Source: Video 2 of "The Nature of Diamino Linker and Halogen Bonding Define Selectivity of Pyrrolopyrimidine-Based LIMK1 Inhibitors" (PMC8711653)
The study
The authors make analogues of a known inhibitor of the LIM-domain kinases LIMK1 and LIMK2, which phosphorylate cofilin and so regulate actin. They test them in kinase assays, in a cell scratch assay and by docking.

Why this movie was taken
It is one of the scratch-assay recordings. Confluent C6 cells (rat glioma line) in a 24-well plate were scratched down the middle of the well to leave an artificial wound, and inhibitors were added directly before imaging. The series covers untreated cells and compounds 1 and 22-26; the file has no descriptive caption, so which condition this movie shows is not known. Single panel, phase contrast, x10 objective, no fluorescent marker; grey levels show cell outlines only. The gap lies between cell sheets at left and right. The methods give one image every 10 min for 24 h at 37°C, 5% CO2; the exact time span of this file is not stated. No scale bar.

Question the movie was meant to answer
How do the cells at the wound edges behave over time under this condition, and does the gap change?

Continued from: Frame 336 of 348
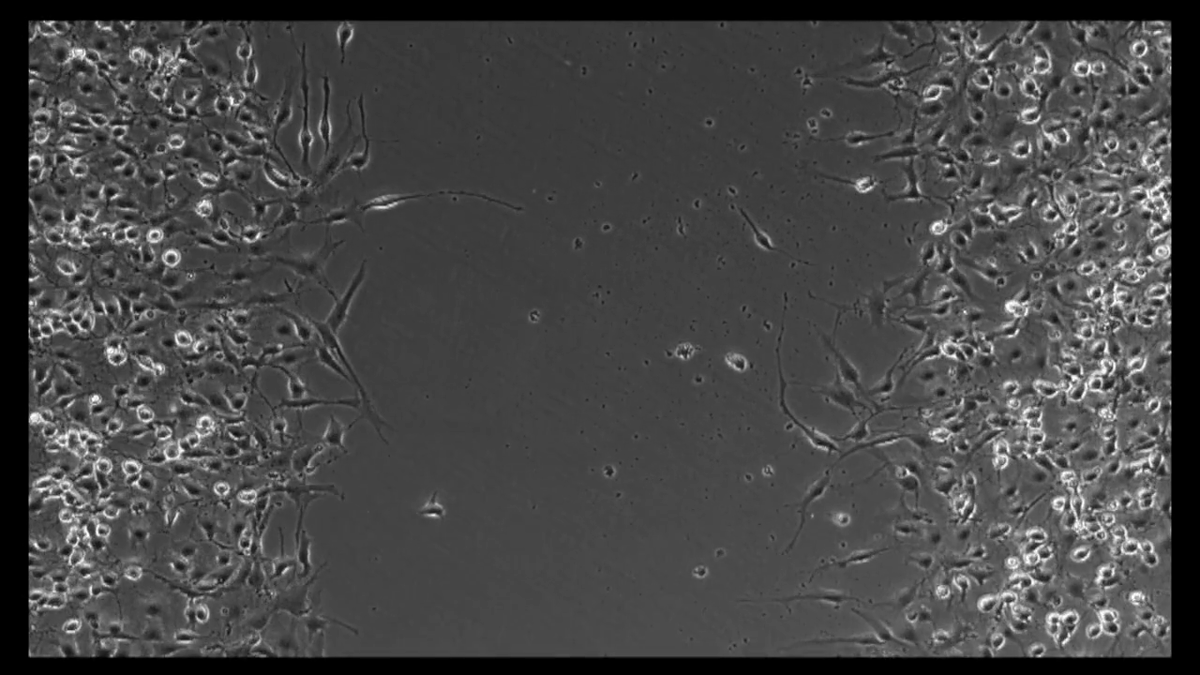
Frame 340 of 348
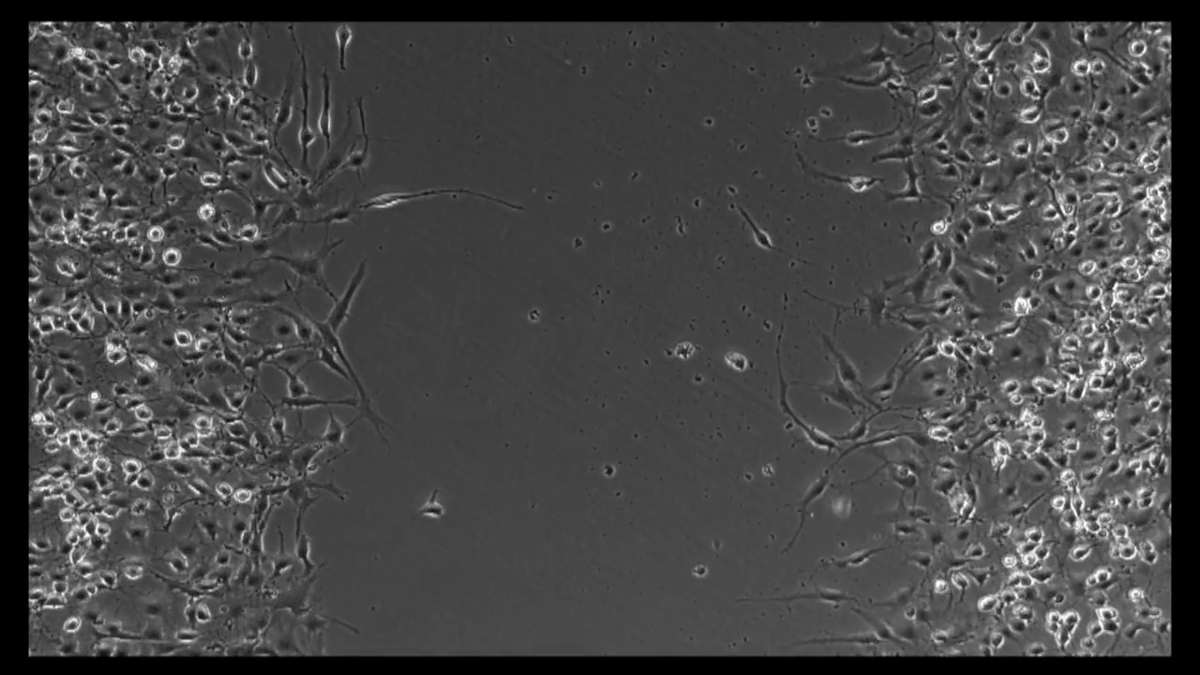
The left sheet's long-process leader now holds its outer tip and fills in the arm behind it: the thin extension from the last interval thickens along its length while the tip gains almost nothing. Cytoplasm is probably flowing forward along an arm whose adhesions hold, as in its earlier cycles.

High on the right margin, a bright edge cell does the most exploring. Its process lengthens and curves sideways in the last step, so it reaches new dish while steering partly along the wound. Elsewhere the lower right leader and the formerly polarised cell with its long upper process stay put.

Deeper in the right sheet, one cell quickly becomes compact and very bright, then looks lumpy; blebbing, death or rounding before division could each explain this. The loosely held cell beside the lower right margin blurs again, supporting a weak grip above the dish.

With two imaging steps covered, the wide gap is unchanged, which says nothing about LIMK inhibition.

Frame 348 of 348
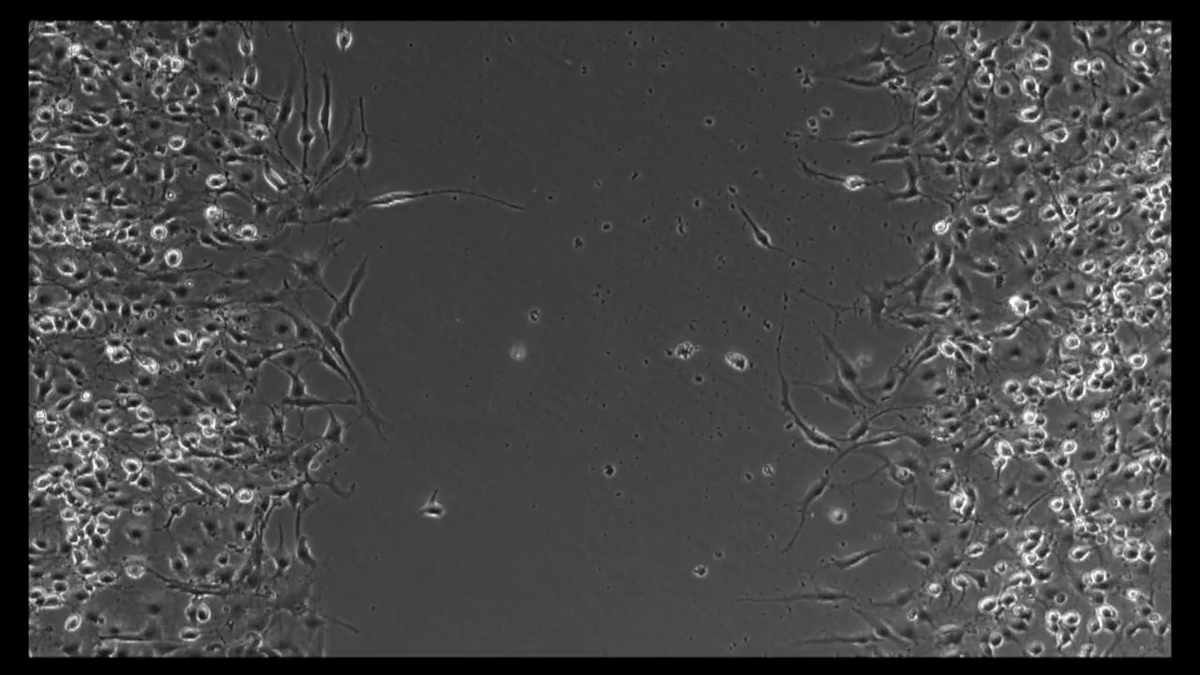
The movie closes with the leaders resting on held adhesions while weakly attached cells shift around them. Over half an hour, the left sheet's long-process leader keeps its tip in place and its body barely moves, so its filled arm has not yet brought another body pull. High on the right margin, the bright edge cell draws back the sideways curve of its process, so that probe probably never gripped firmly.

Rounded, blurred cells appear late in mid-gap and beside the star-shaped group. They have no trail from either margin, so they probably drifted in from the medium rather than crawled. The loosely held cell near the lower right margin sharpens, probably settling closer to the dish. Deeper in that sheet, the very bright cell stays compact without splitting, slightly favouring blebbing or death over division.

Overall, cells protrude, move their bodies and re-spread after rounding, but mostly out of step. The wound remains open, having lost about a third of its starting width in 24 hours. Without a control, this cannot reveal whether LIMK is inhibited.

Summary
C6 cells refill a scratch one by one: they push out processes, probably by actin assembly, anchor them, and bring the body forward. Actomyosin may do the pulling, but in other work C6 cells slowed on open dishes only when myosin II and dynein were both blocked [PMC3972233]. The file holds 145 distinct images, which at 10 min each is 24 h. In the first 3 h (frames 1–40), edge cells spread and probed the bare dish, and dislodged cells regained their grip. From about 3 to 9 h (frames 40–129), bodies began sliding into anchored arms. From 9 to 12.5 h (frames 129–181), protrusion, pulling and rounding ran out of step, so cells moved but the margins gained little. From 12.5 to 22 h (frames 181–315), a few persistent leaders on both sides advanced repeatedly while others stalled or lost their fronts. On the left, the main leader was a cell from behind the first row whose long process crossed the earlier branched leader and overtook it. In the last 2 h it first extended its tip, then rested. Rounding was often reversible, and many compact cells remained behind both margins. The sheets never met.

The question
The movie answers the behaviour question clearly, but not what it says about the treatment. Edge cells advance as separate, stop-and-go leaders rather than a continuous front. The gap shrinks by about a third (27–36%, depending on how thin processes are counted). It narrows fastest in the first 6 h, partly by cells flattening at the edge, and more slowly afterwards. The same measurement on five sister recordings shows how unusual this is. In four of them the sheets meet by about frame 225 of 348 and the gap then fills, including one wound that started just as wide; the fifth loses about half its width. So slow closure is not simply how C6 cells fill such a wound in this study, nor a matter of a wide scratch. It would fit LIMK inhibition, which reduced migration and increased adhesion in human glioblastoma lines [PMC4253441]. But the recordings carry no labels saying which is untreated, each is one field, and culture state or handling could also differ. Growth seems to add little here: the rounded doublets that could be followed stayed joined.

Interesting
A cell beside the right sheet rounds fully and re-flattens twice without dividing (flattening at frames 166–169 and 322–329). While its body is round, the far end of its thread sprouts and lengthens a new process, from about frame 110 to the end. Body rounding and protrusion can therefore be uncoupled within one cell. I am confident of the behaviour, not the cause. A nuclear marker with live myosin imaging, with and without ROCK and dynein inhibition, would test it.

Leaders develop very long, thin processes, short at frame 40 but prominent by frames 267–348. Extension may be outrunning body movement or retraction. In macrophages, loss of RhoA and RhoB impairs retraction of tails and extensions [PMC4848558], but C6 cells may also form such processes naturally. The lengthening is clear; a link to LIMK is a guess. Measure process length against phospho-cofilin in controls and LIMK knockdowns.

High on the left margin, spindles align along the wound (frames 315–348), spending motility without closing it. Tension between neighbours or scratch-made grooves could guide them. I am moderately confident of the alignment. Compare scratches with removable-insert gaps, and sever neighbours by laser.

